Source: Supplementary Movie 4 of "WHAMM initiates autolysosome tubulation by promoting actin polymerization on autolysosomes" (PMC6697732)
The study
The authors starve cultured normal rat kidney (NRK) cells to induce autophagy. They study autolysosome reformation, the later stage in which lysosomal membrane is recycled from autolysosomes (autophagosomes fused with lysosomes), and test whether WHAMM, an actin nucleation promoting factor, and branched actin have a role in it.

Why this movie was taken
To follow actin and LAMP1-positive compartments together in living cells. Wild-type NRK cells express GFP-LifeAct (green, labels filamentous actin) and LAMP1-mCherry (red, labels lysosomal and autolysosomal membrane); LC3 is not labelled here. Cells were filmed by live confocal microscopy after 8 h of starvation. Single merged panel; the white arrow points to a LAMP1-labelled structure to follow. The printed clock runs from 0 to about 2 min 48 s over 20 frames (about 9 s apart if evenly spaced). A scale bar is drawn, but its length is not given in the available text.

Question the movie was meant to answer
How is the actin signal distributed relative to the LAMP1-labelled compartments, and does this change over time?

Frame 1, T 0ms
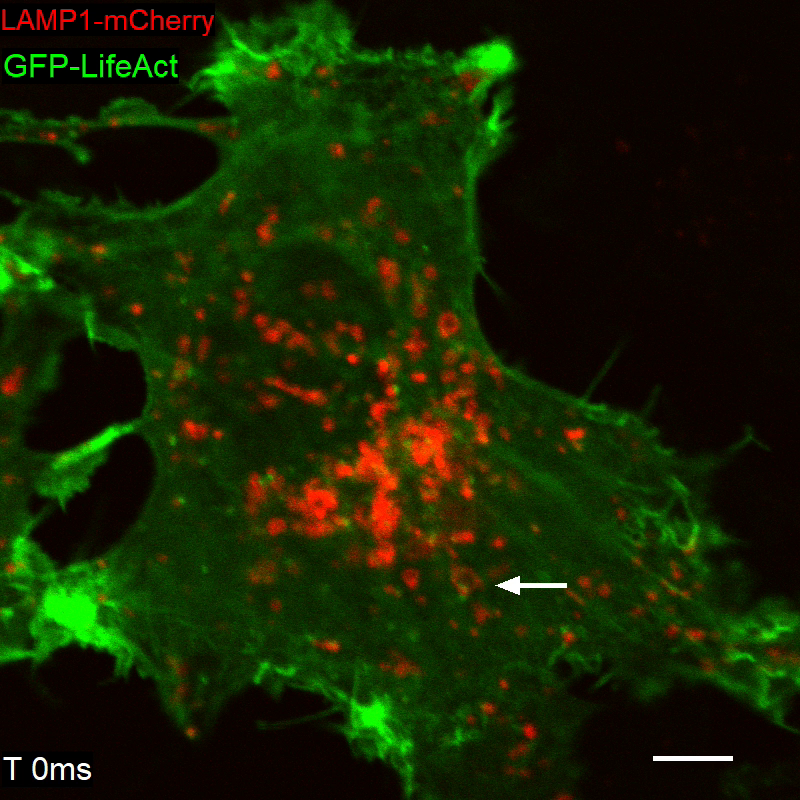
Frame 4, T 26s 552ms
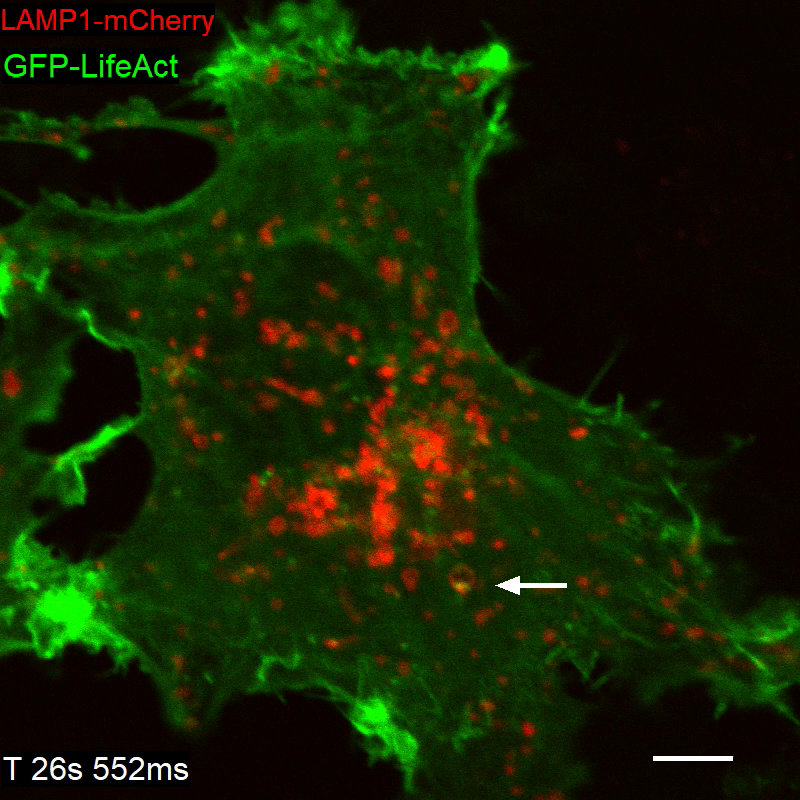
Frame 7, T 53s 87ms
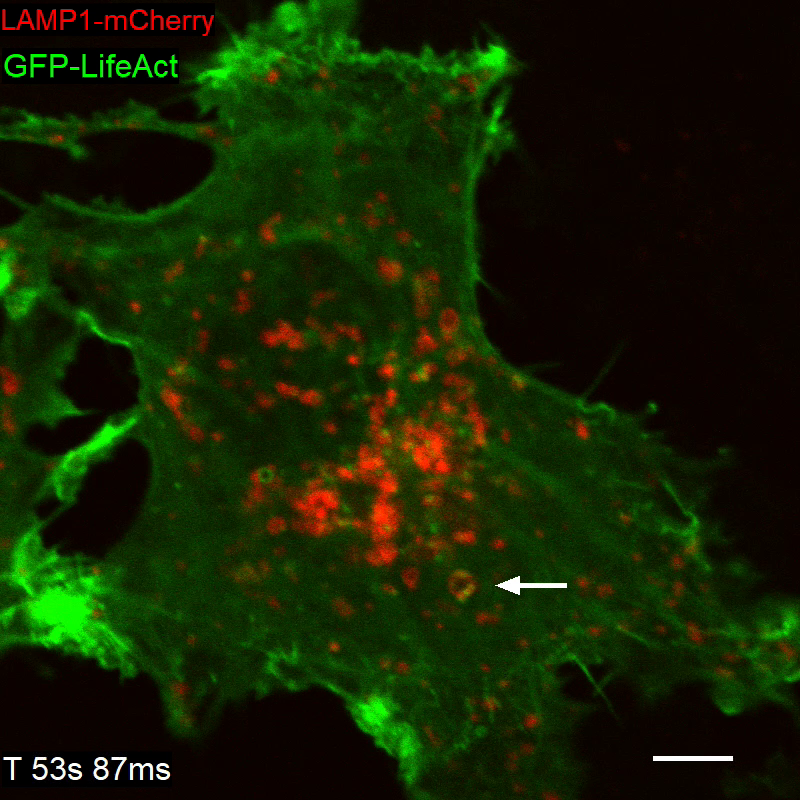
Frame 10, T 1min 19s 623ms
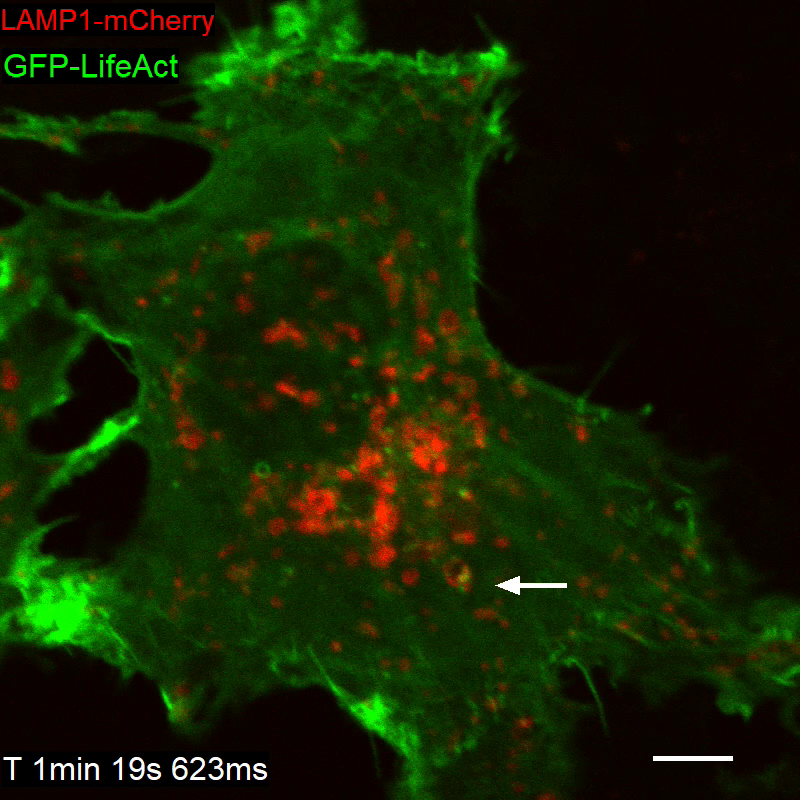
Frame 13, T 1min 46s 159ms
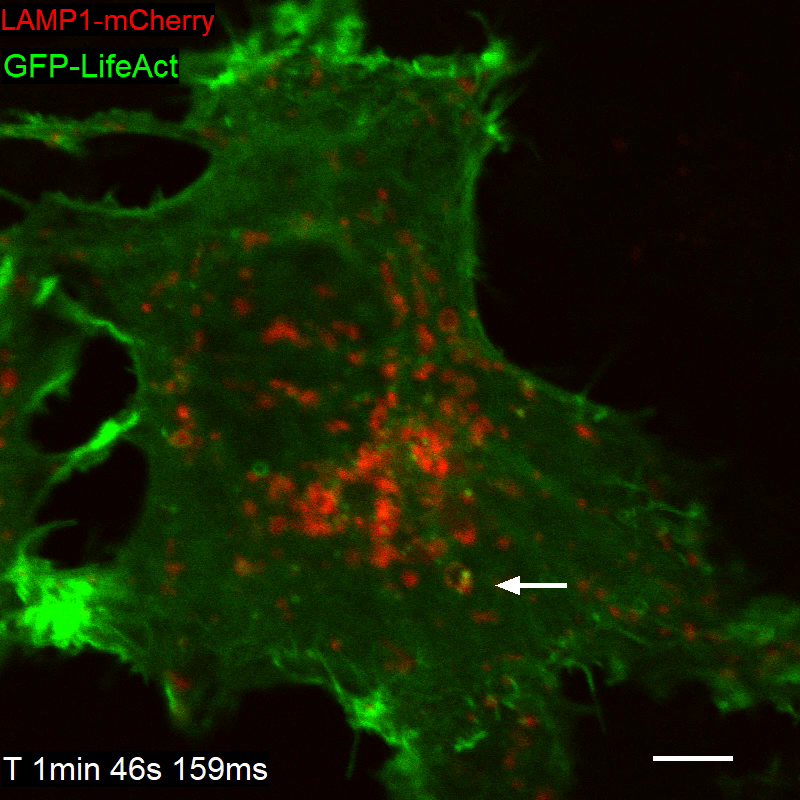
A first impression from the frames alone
Actin on one autolysosome-like ring forms a lasting, repositioning patch that builds up without producing a long tubule. Seen: LifeAct is weak at first, gathers on one rim by frame 4, shifts around the rim, moves with the ring, is compact and bright by frames 11-16, and ends on the lower rim. A LAMP1-rich bulge beside it grows, flattens and returns. Known: branched actin often marks small domains at bud necks on endosomes. Inference: a long-lived nucleation domain may start buds repeatedly, with most failing to extend, or actin may do something other than make tubules, such as holding tension or sorting membrane. Rotation or a docked actin-coated vesicle remains possible.

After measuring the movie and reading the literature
Lasting actin patch shifts around one lysosome ring
In one starved rat kidney cell, one lysosome-type ring carries an actin patch that lasts and grows over nearly three minutes, at first turning together with the membrane and later shifting separately from it, with no long tube seen growing out.

Limits first. This is one ring in one cell, in one optical plane. The tests that would settle the cause (z-stacks, photobleaching, acute Arp2/3 inhibition) cannot be run on this movie.

The description holds. The arrowed LAMP1 ring carries LifeAct above local cytoplasm in 20 of 20 frames. The signal is faint at first, collects on the lower rim by frame 4, and its total rises unevenly from 7,200 to about 13,000 by the end while the background is flat. It is not bleed-through, and the ring's dimming matches bleaching of other LAMP1.

The patch swings about 150° by frame 11 and then returns about 60°. Is this just the ring turning? In frames 3-7, quite possibly: actin and the LAMP1-rich arc turn by similar angles. Later they part. Between frames 8 and 11 they go in opposite senses, and from 13 or 14 onward actin moves 30-45° while LAMP1 turns about 5°. Separation is clear in 5 of 10 overlapping intervals. A weak second actin spot moves opposite to the main patch in both stretches where it can be followed, but is above noise only in some frames. A sphere rolling out of the plane remains possible, and bleach-corrected LAMP1 suggests some focus or shape change. The patch has lobes, so part of the shift is one lobe fading as another brightens. It does not act as a propulsive tail.

The proposed biology is only partly supported. Short LAMP1 nubs appear on the patch's side in the second half and no long tubule is seen in the plane. Nothing shows that the patch makes the nubs or that they are failed buds. In Movie 2, WHAMM stays on the budding side of one autolysosome in 27 of 28 images while LAMP1 reach fluctuates; it does not travel widely. No other movie has an actin label, and other LAMP1 objects here touch actin only a little more often than chance. LC3, WHAMM and Arp2/3 are not labelled here.

The paper already says actin stays enriched through time at the budding site, and Fig. 3f prints this ring to 79 s with its arrow moved; Supplementary Fig. 4 is fixed cells only. Wandering, lasting WASH domains on endosomes are published, as is actin that persists at late-endosome bud necks. What remains is a single-ring example of a known behaviour on a starved-cell LAMP1 ring, including its later decoupling from LAMP1.

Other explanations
1. Rigid in-plane rotation. For the first phase (f3-f7): about 0.5; green and red turn alike (-65|-55, -48|-50), with only the weak second spot against. For the whole movie: about 0.07; f8-f11 goes in opposite senses and f13-f20 shows LAMP1 nearly still while actin moves 30-45°.
2. Out-of-plane roll or focus change of a sphere with a fixed actin crescent: about 0.25. For: two spots moving oppositely, corrected LAMP1 rising then falling, ring contrast falling late. Against: radius constant 10-11 px; patch total rises about tenfold from f1 and 1.8-fold from f4. Not excluded.
3. Docked actin-coated vesicle or fusing organelle: about 0.15. For: compact blob f14-18; a LifeAct-coated, LAMP1-poor ring at (262,473) exists in this cell; actin patches host docking on a pathogen vacuole (PMC5927470). Against: membrane-following arc with lobes in f3-f13.
4. Propulsive tail: about 0.03; 5 rear, 5 front of 12 steps.
5. Bleed-through, bleaching or display artefact: below 0.02. Chance overlap with unrelated cytoplasmic actin: for this ring unlikely (20/20 frames, moves with ring), though for other LAMP1 objects much of the overlap is at chance level.

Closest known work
Nearest: PMC3380866 (opened by passages): WASH domains on endosomes are discrete and several per enlarged endosome, their position "fluctuates over time" while they stay on one endosome, tracked for 3 min during FRAP. Same: lasting, wandering, multiple nucleation domains. Left as new: a LifeAct patch on a LAMP1 ring in starved cells with partial decoupling from LAMP1, n = 1.
PMC6697732 (source, opened by passages): same ring to 79 s, enrichment at the budding site.
PMC9274145 (opened by passages): actin, ARP3 and COR1C stay at the neck of Rab7 late-endosome buds through fission; over-extended actin stalls buds. Differs: fission observed; no relocation in passages read.
PMC11498936 (opened by passages): actin patch at rear of moving late endosomes; not so here.
PMC5927470 (opened by passages): actin patches as docking and fusion sites on a vacuole; supports rival 3.
PMC10860245 (review, opened by passages): restates the source; no patch dynamics in passages read.
PMC6314544 (search abstract only): JMY comet tails; different behaviour.

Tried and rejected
First crops cut off the ring; redone in a check. A cytoplasm null that included bright actin hid the second spot; replaced by an empty-cytoplasm null, chosen after the first failed, so the second spot counts as supporting evidence only. Claim that rotation is excluded for the whole movie withdrawn: a check shows actin and LAMP1 turning together in f3-f7. LAMP1 loss from the ring rejected (bleaching). Comet tail rejected. Movie 2 extension cycles not counted because a tip bead joining the mask changes the reach abruptly; the one outlying angle (336°) has its maximum near the body centre. Search for further actin-bearing LAMP1 objects found only a small excess over shifted masks.

